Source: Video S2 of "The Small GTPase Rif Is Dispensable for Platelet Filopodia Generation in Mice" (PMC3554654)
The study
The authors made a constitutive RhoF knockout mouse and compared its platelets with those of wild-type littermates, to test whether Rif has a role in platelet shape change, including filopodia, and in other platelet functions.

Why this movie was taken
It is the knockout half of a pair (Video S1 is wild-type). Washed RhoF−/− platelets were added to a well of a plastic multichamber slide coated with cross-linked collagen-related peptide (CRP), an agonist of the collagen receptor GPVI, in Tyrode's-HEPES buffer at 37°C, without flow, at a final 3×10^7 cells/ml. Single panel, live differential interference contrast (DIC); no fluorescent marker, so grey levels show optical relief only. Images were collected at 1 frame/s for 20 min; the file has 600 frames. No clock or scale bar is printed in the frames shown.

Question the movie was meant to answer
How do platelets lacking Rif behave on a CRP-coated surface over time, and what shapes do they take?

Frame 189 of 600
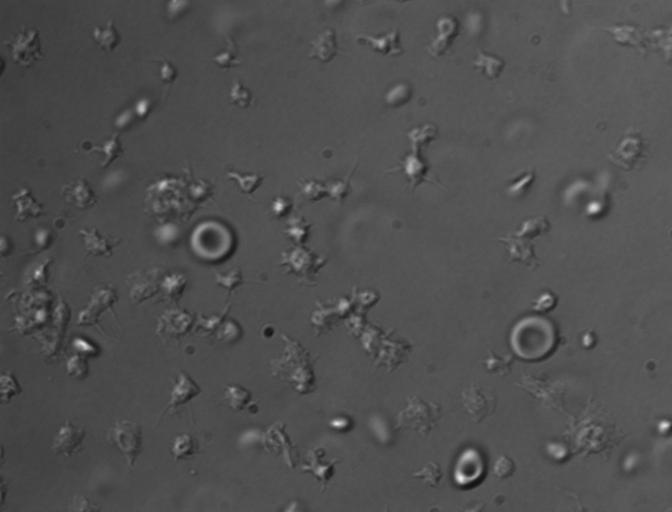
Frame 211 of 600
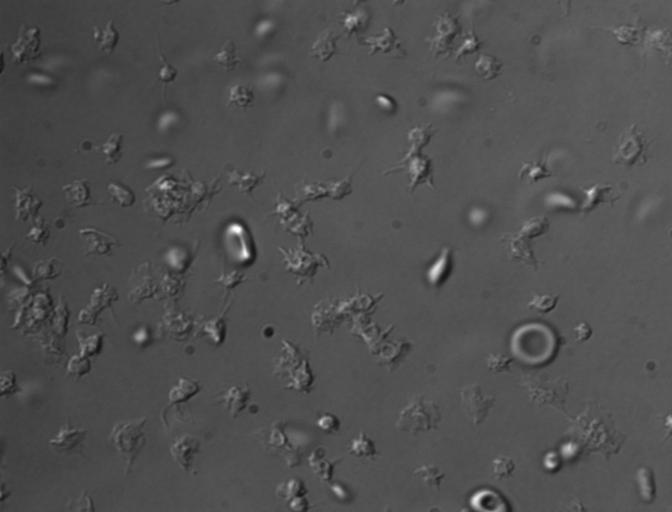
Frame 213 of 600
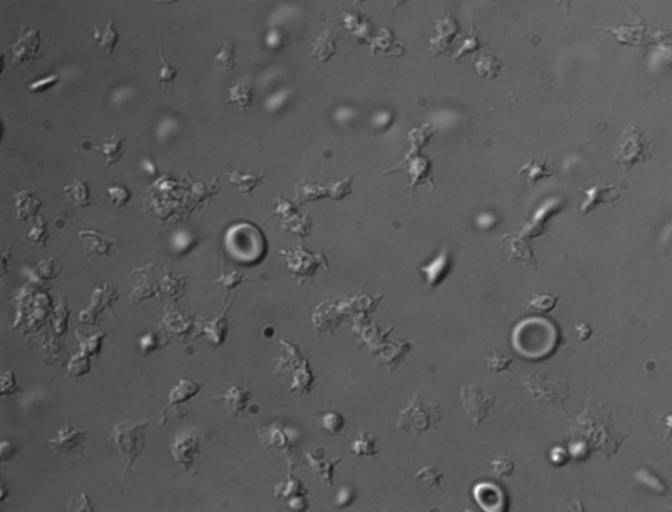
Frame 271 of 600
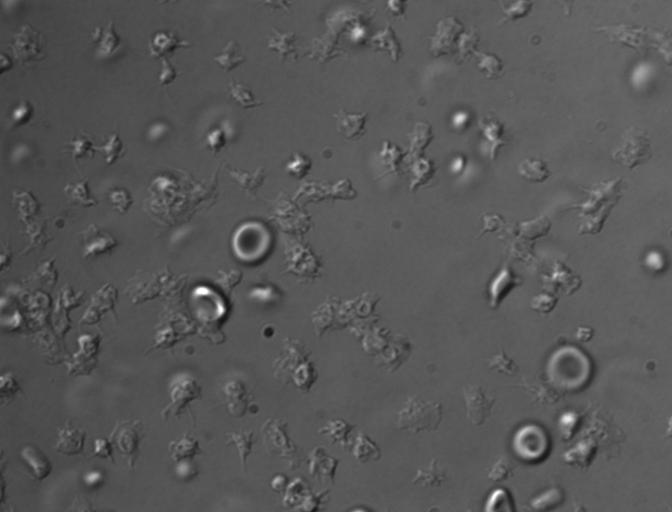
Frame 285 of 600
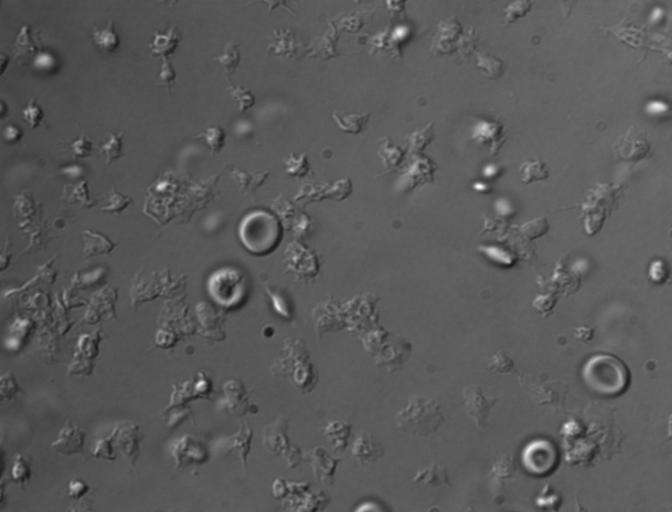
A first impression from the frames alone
One thin platelet process becomes a link between cells, then thickens into a long-lived stalk instead of retracting or being absorbed. Seen: at frames 137-171 a small spiky platelet carries one or two very thin processes. By 188-213 one of them runs as a straight strand to a body below. By 393-411 it is a broad, curved stalk, sometimes forked at the platelet end, and it is still present at 599. Most filopodia on neighbouring cells disappear into the spreading body, so this process has a different fate. Known: platelets can pull membrane tethers, and filopodia are normally thin actin bundles. Inference: the thin link may have been stabilised by adhesion at both ends and then filled with cytoplasm, membrane, actin or microtubules, turning it into a cell-cell bridge. A second stalked pair, above centre, persists from about 365 to 599, so this is not a single accident. Without a count in wild type it cannot be tied to loss of Rif.

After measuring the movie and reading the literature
Thin links between platelets widen into bridges
In this film a thin spike from one platelet is met by a spike from a later-landing neighbour, and the link between them widens and lasts to the end; one link in a normal-mouse film also widens, so loss of Rif is not needed.

What could not be tested comes first: whether touching stabilises a filopodium, what fills the link, whether membranes fuse, and whether Rif changes the frequency. No touched-against-untouched count or genotype census was made. What was followed is three hand-picked links, and three of three widened; opposed paired strands were seen in one.

The small platelet left of centre grows a thin downward filopodium from about frame 100. It gave no signal where the lower part of the link would lie. A second platelet lands at about 173-177, and by 189 has raised its own thicker process, which runs beside the first. Two lines about 6 px apart are visible before and after a red cell hides the site at about 245-295. With no drift and unchanged position, this is most likely the same structure, by inference.

At 60% of its length the DIC extent rises from 5-6 px to 11 px by 330-345 and about 14 px later. At 40%, though, it was already 10.5-11 px early and only 12.5 px at 302-308. Part of the 'thickening' is therefore two strands lying together. The upper body also tapers into the link, and a third platelet joins from about 307 and makes much of the late fork. The late 'rounded body' is not reliably the original partner.

The second pair is real: a lower-cell process meets a blob on the upper cell by about 405. At a row clear of a fixed dark spot, width goes unevenly from 3-4 to 8 px.

In the wild-type CRP movie, a link is a compact strand at 405-458 and a 20-26 px sheet after 465; a fainter thread precedes it but is below threshold and may be broken near 360. One wild-type link shows that loss of Rif is not required for widening. It does not show the paired origin or equal frequency.

The ordinary explanation is touching filopodia followed by spreading along the contact. Filopodia becoming sites of lamellipodial growth are known on collagen IV (PMC7281675), and lamellipodia forming between filopodia are known (PMC4776100). The passages of the source paper that I read, and its Figure 3, mention no links between platelets. What remains as new is one tracked paired origin, a modest case of known spreading behaviour and not a Rif phenotype.

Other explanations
(a) One filopodium alone thickens into the bridge, as first read: about 10%. For: the upper strand stays in place and brightens. Against: the early process did not span the gap and the partner raised its own.
(b) Apparent thickening is mostly bundling or overlap of separate processes, including the third cell, with little growth of any one: about 35%, and compatible with the best explanation. For: width at 40% was nearly complete before the red cell passed. Against: the 60% position doubled, and the upper body visibly tapers into the link.
(c) A new elongated platelet replaced the strand while it was hidden: about 5-10%. For: the gap at 245-295. Against: same position and line spacing before and after.
(d) Passive membrane tether: under 5%. Against: no flow, filopodium present before the partner landed.
(e) One barbell-shaped platelet: excluded for the main event, where the cells land separately; not excluded for the stalked cell in S3.
(f) Drift or duplicate frames: excluded. Overlying cells do disturb widths at about 435-445 and 560-570.
(g) Effect of Rif loss: not required, from 1 wild-type link; a frequency difference is untested.

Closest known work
Nearest opened: PMC7281675 (passages). On collagen IV, microtubules enter the core of main filopodia and the early lamellipodium usually extends from there. Same: a filopodium becomes the site of broad spreading. Differs: single platelets, chosen to avoid neighbours; no contacts.
PMC4776100 (passages): lamellipodia form between filopodia; authors suggest filopodial platelets may recruit others. Differs: single cells, no bridge.
Not opened, abstracts only: PMC5668372, filopodia pulling on fibrin; PMC5261017, filopodia-induced zippering in prostate cancer cells.
Left as new: one tracked event in which opposed filopodia of two platelets lie side by side and the contact lasts and widens. The searches cover open titles and abstracts only, so absence from print is weakly supported.

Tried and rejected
Not run: touched-versus-untouched filopodium survival, and a census of links per genotype. The first has no count here, so 'contact stabilises' is untested. For the second, more links are visible by eye in the knockout CRP movie than in wild type, which would favour a genotype difference, but focus and shear contrast differ and nothing was counted. The dark-spot drift check in a check failed because cells entered the window; phase correlation was used instead. The over-exposed wild-type close-up was redone. Second-pair widths at y=224 and 228 rejected because of the fixed dark spot. Fibrinogen: the S4 link (frames 530-600) starts too late and joins a mobile cell; the S3 dumbbell is already stalked at about 440 and stays stalked without clear widening, origin unknown.

